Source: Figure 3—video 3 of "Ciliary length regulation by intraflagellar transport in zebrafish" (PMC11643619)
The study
The authors image intraflagellar transport (IFT), the traffic of protein complexes along cilia, in several cell types of living zebrafish whose cilia differ in length, and test factors that might influence it.

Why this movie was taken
It is one of five movies, each of a different type of cilium; this one is captioned as pronephric duct. The embryos carry Tg(hsp70l:ift88-GFP), in which heat shock (37 °C, 4 h) drives Ift88, an IFT component, fused to GFP. The fish were otherwise wild type, anaesthetised and embedded in agarose. Single panel, one channel in greyscale: bright signal is Ift88-GFP. Spinning-disc confocal, single focal plane, 200 ms exposure, continuous acquisition; the printed clock runs from 0.00 to 18.96 s. Scale bar probably 10 µm (from a movie note in the text). The exact age is not given in the caption; heat shock was at 24 hpf or 4 dpf.

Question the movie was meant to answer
Can Ift88-GFP be followed over time in these cilia, and how does the signal behave along them?

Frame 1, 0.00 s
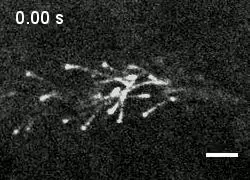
The pronephric duct is the embryonic kidney tubule, an epithelial tube whose cells project cilia into a narrow lumen. In zebrafish generally, some of these cells bear one motile cilium and others bear many, and their beating helps drive fluid toward the cloaca. Ift88 belongs to the IFT-B complex. Trains built from IFT complexes leave a pool at the ciliary base, are carried to the tip by kinesin-2 and return with dynein-2, supplying the axoneme with parts. Heat shock has loaded these cells with Ift88-GFP, so the movie asks whether that traffic can be followed along cilia in a living duct.

The cilia already contain the fusion protein. Many show a bright knob with a thinner, fading shaft, and along both margins of the group the knobs lie outward while the shafts slant inward. The knobs are therefore probably basal pools of Ift88 at the apical surfaces of opposing duct walls, with the shafts entering the lumen, although tip accumulation cannot be excluded without a basal body marker. Some shafts look beaded, which may reflect separate trains. In the dense centre, overlapping cilia, perhaps from a multiciliated cell, cannot be told apart. One frame reveals neither transport direction nor beating.

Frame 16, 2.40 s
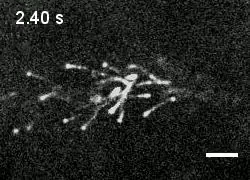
Ift88-GFP travels along anchored cilia, mostly away from the outer knobs. In one upper-wall cilium a bead moves from about 5.5 to 7 µm from its knob within the first second, roughly 1.5 µm/s. In the cilium at the right of the lower wall a bead advances from 5.4 to 7 µm over 1.5 s, near 1 µm/s, and a fainter patch then seems to run back toward the knob at two to three times that speed. These are plausible IFT speeds, so kinesin-2 would be the carrier if the knobs are bases, and dynein-2 would account for the return.

One lower-wall cilium, at first little more than a knob, gains a short inward shaft, brightening mainly after 1.5 s. The edge of its signal creeps outward at about 0.8 µm/s, so trains entering the cilium explain it better than a sudden tilt into focus.

In the central tangle a bright patch slides along an arching shaft at about 0.9 µm/s; cargo moves there, and the shaft itself need not bend. The knobs and the well-resolved shafts hold their positions. Beating at tens of hertz would blur within each 200 ms exposure, so the crisp stretches argue against wide sweeping there, while the hazy distal parts could be beating or out of focus.

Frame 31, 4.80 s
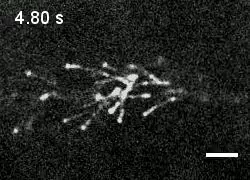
Ift88-GFP moves outward in successive trains. In the upper-wall cilium followed earlier, a bead travels from 5 to 7.2 µm from the knob between 2.4 and 3.8 s, about 1.3-1.5 µm/s, and another signal farther out advances from 8.7 to 10.6 µm between 2.9 and 4.1 s. Two beads moving the same way at similar speeds on a shaft that keeps its axis suit kinesin-2 trains better than a focus change. The bright proximal stretch persists, perhaps because more Ift88 is loaded there.

The lower-wall cilium that had gained a short shaft keeps extending its bright edge outward at about 0.8 µm/s, reaching 3-4 µm, while a faint, beaded line traces the shaft to about 10 µm. An axoneme cannot grow that fast; the shaft was there already, and several trains, or slightly better focus, now make it visible.

Its neighbour shows a gap beyond its proximal stretch, behind which fresh signal moves outward from about 2 µm, so spaced trains explain the gap. The right lower-wall cilium starts another outward pulse from its knob at about 3.6 s. In the centre, a patch continues along the arching shaft at about 0.8 µm/s.

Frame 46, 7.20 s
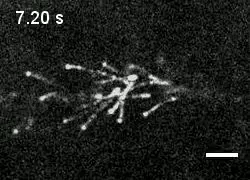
Ift88-GFP now visibly runs both ways, as IFT should. In the upper-wall cilium a bead separates from the knob and moves from 1.6 to 3.4 µm between 4.6 and 7.2 s, about 0.7-0.9 µm/s, as if a train were leaving the basal pool. The right lower-wall cilium sends a bright pulse outward from about 1.5 to nearly 4 µm by 6.5 s, near 1 µm/s, which opens a gap behind and ahead of it.

Return traffic stands out in the outermost upper-wall cilium: two faint streaks move from about 8 µm to 3-4 µm from its knob, one from 4.8 and one from about 6 s, at roughly 2.7-3 µm/s. That is two to three times the outward speed. In hair-cell cilia of the ear crista filmed with the same reporter, where the base can be identified from the cell bodies, base-to-tip movement is also about half as fast as tip-to-base movement; in Chlamydomonas the speeds were about 2.1 and 3.6 µm/s (PMC7652414). The asymmetry therefore supports reading the outer knobs as bases, slow beads as kinesin-2 traffic and fast streaks as dynein-2 traffic.

The gapped lower-wall shaft regains signal by about 5.5 s. Trains entering from both directions could fill it faster than any single train.

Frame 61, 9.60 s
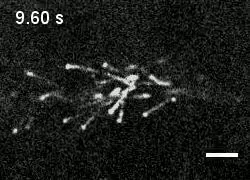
The upper-wall cilium now shows cargo coming back. A patch about 8 µm from its knob, first clear near 8.6-8.9 s, moves toward the knob and lies at 6.6 µm by 9.6 s, about 2.5 µm/s. Its direction and speed match the fast streaks seen before in its neighbour, so it is probably retrograde traffic driven by dynein-2 rather than protein leaving the base. The small spot beside this shaft, about 7.5 µm from the knob, stays still and should not be taken for a train.

Other cilia show both directions. In the inner of the two lower-wall cilia left of the centre, a far signal starts outward from about 11 µm while another runs inward from 5.4 toward 3.6 µm at about 2 µm/s. In the central arching shaft, a patch returns by about 4 µm between 8 and 9.6 s, at 2.4 µm/s. The right lower-wall cilium refills its gap from 8.5 s as a bead moves outward near 0.9 µm/s, with both end knobs in place: cargo changes, not the position of the cilium.

The two lower-wall cilia left of the centre dim only partly near 9.4 s and keep their knobs and axes. Passing trains and gaps can account for this without the shafts leaving focus.

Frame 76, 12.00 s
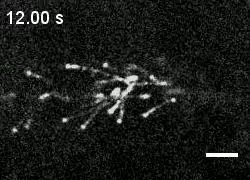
Returning and departing Ift88 meet at the base of the upper-wall cilium. The inward patch continues from 6.6 to about 4 µm from the knob by 10.3 s and merges with the bright proximal stretch, which then reaches 5-6 µm by 10.8 s. That stretch was therefore refilled at least partly by cargo coming back from the shaft. Near the end a bead appears at about 5 µm and another moves from 7.2 to 8.4 µm, so outward traffic resumes.

The outermost upper-wall cilium releases a clear train: from 10.5 s a bright front leaves its knob and reaches 3 µm by 12 s, near 1 µm/s, as expected for kinesin-2. A faint streak crosses it inward after about 10.2 s, too quickly at this frame interval for a reliable speed. The right lower-wall cilium carries a bead from 5.7 to nearly 8 µm at about 0.9 µm/s, toward its inner knob, and a bright patch runs outward along the central arching shaft at about 1.4 µm/s.

Of the two lower-wall cilia left of the centre, the inner one loses about half its signal near the knob by 10.6 s and partly recovers, while the outer one gains signal farther along as a train advances near 1 µm/s. They change at different places and times, so a shared push by fluid is not needed.

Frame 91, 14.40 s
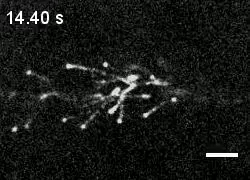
The upper-wall cilium gives the clearest train so far. A bead moves steadily from about 8 µm at 12.4 s to 11 µm from the knob at 14.4 s, about 1.5 µm/s, and a second follows from 5 to 6 µm at about 1.1 µm/s. Kinesin-2 would carry trains this way, and the spacing shows that more than one travels in a cilium at once. Because these beads move at different points along the shaft, the bright proximal stretch seems to lengthen and break up when trains merge with it or leave it; a gap that fills at once need not mean that one train crossed it.

In the outermost upper-wall cilium the train that left the knob continues from 3.0 to about 4.9 µm, near 0.8 µm/s. It moves slowly and without a jump, as cargo on a track would. A fainter spot near 7 µm stays in place and may mark the distal end.

The inner of the two lower-wall cilia left of the centre shows a return: a streak runs from about 8.4 to 5 µm from its knob between 12.7 and 14.4 s, at 2.2 µm/s, as expected of dynein-2. Its knob and shaft hold position, and its distal signal fades only gradually while the neighbour's hardly changes, so I see no joint loss of focus.

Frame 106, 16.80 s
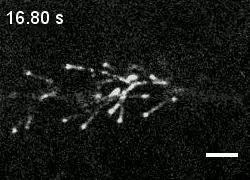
Trains follow one another outward in the upper-wall cilium. One moves from 7.8 to about 11 µm from the knob between 14.4 and 16.8 s, near 1.5 µm/s, and another follows from 5.9 to 7.5 µm after 15.1 s, near 0.8 µm/s. They keep the same order, 3-4 µm apart, so kinesin-2 appears to be launching Ift88 repeatedly rather than the shaft tilting through focus. The following bead reaches the still spot beside the shaft by 16.8 s, where the two are hard to separate.

The outermost upper-wall cilium carries its train from about 4.9 to 6.8 µm, near 0.8 µm/s, toward the spot that already lay near 7 µm. If that spot is the tip, the cargo is arriving where IFT trains generally reorganise before dynein-2 returns them.

Return traffic continues elsewhere. A streak in the inner lower-wall cilium left of the centre runs from about 10 to 5 µm from its knob by 16.5 s at 2.1 µm/s, crossing slower signal. In the right lower-wall cilium a fainter one leaves the inner knob near 15 s at about 2.3 µm/s, and the central arching shaft has one near 2 µm/s. Fast inward and slow outward movement in four cilia argues for directed transport, while their knobs stay still.

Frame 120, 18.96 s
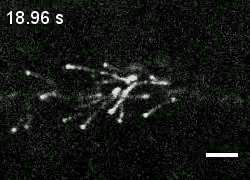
The following train in the upper-wall cilium keeps going. It passes the still spot near 7.5 µm, is at about 9 µm by 17.8 s and near 11 µm at the end, about 1.5 µm/s, while the train ahead of it passes 12.5 µm by 17.3 s and enters the crowded centre. The apparent stall near 7.5 µm belongs to the stationary spot beside the shaft, not to the cargo. Behind the train the bright proximal stretch breaks up and its outer end shortens, probably because fewer trains are loaded there at that moment.

In the outermost upper-wall cilium the train merges with the distal spot at 7-7.5 µm, and that signal fades after about 18.4 s. Cargo may be breaking up at the tip or the tip may leave focus; no single returning train is clear.

The inner of the two lower-wall cilia left of the centre regains signal near its knob after 17.8 s, as if new trains were entering. The right lower-wall cilium's middle thins between fixed end knobs while a fainter bead moves outward. Across 19 s the cilia stayed anchored and Ift88-GFP travelled both ways along them: outward near 1 µm/s, inward near 2 µm/s.

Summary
Epithelial cells of the pronephric duct project cilia into a narrow lumen. IFT trains carry parts along each axoneme; in other cilia, kinesin-2 drives them out from a basal pool and dynein-2 brings them back. Here Ift88-GFP marks bright knobs, most of them probably basal pools at the apical surface, with dimmer shafts slanting into the lumen. The followed knobs moved less than about 0.5 µm over 18.96 s, and the best-resolved shafts kept their axes, while beads and gaps travelled along them. Outward movement was slow, about 0.6-1.7 µm/s and typically near 1 µm/s. Inward movement was fainter and faster, about 1.3-3 µm/s and typically near 2. In one upper-wall cilium a patch returned toward the knob at 8.9-10.3 s, and three trains then ran outward one after another between 12 and 18.96 s. In its outermost neighbour one train could be followed from about 2 to 7 µm between 10.5 and 18 s. Two lower-wall cilia near the centre brightened and dimmed in parts, but not together more than chance predicts. Cilia in the crowded centre could not be separated reliably.

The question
Yes. Ift88-GFP can be followed over time in these cilia, and distance-time plots along the shafts show directed traffic in both directions. Slow outward streaks appear in the two upper-wall cilia, the two lower-wall cilia near the centre, the right lower-wall cilium and a central arching shaft, and fast inward streaks appear in the same cilia. The stronger tracks were well above what scrambling the order of the images gives; mirror-image slopes were not. Ear crista cilia filmed with the same reporter, with known bases, also show slow base-to-tip and roughly twice-as-fast tip-to-base movement, which supports the knobs as bases. Limits: speeds assume a 10 µm scale bar and come from few tracks in one embryo, inward tracks often span only five to twelve images, and no train was followed over a whole cilium into the dense centre. Motor identities are inferred, and overall brightness falls during the film, so slow dimming is not evidence of loss of cargo.

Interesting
1. The right lower-wall cilium keeps two knobs about 10 µm apart while pulses leave the outer one at about 1 µm/s and return faster from the inner one. By the speed rule the outer knob is the base and the inner one the tip, so this tip probably holds a pool of Ift88, as crista cilia do. I am fairly confident. Labelling basal bodies and axonemes, then bleaching one knob, would test it.

2. A bright knob on a horizontal central shaft seems to belong to a cilium pointing against the others. Yet slow signal on that shaft moves toward the knob at about 0.6-1 µm/s, so the knob is probably a tip and the cilium leans the same way along the duct as its neighbours. A shared lean could reflect planar polarity or flow. The overlap keeps my confidence moderate, and the cause is a guess. Basal-foot labelling and blocking flow would help.

3. Resolved shafts stay crisp and on axis, with no obvious wide beating. These cilia may be immotile, crowded, or slowed by the preparation. My confidence is low, because 200 ms exposures could average beating and the hazy distal parts may be moving. High-speed imaging with a membrane marker, with and without anaesthetic, would test it.

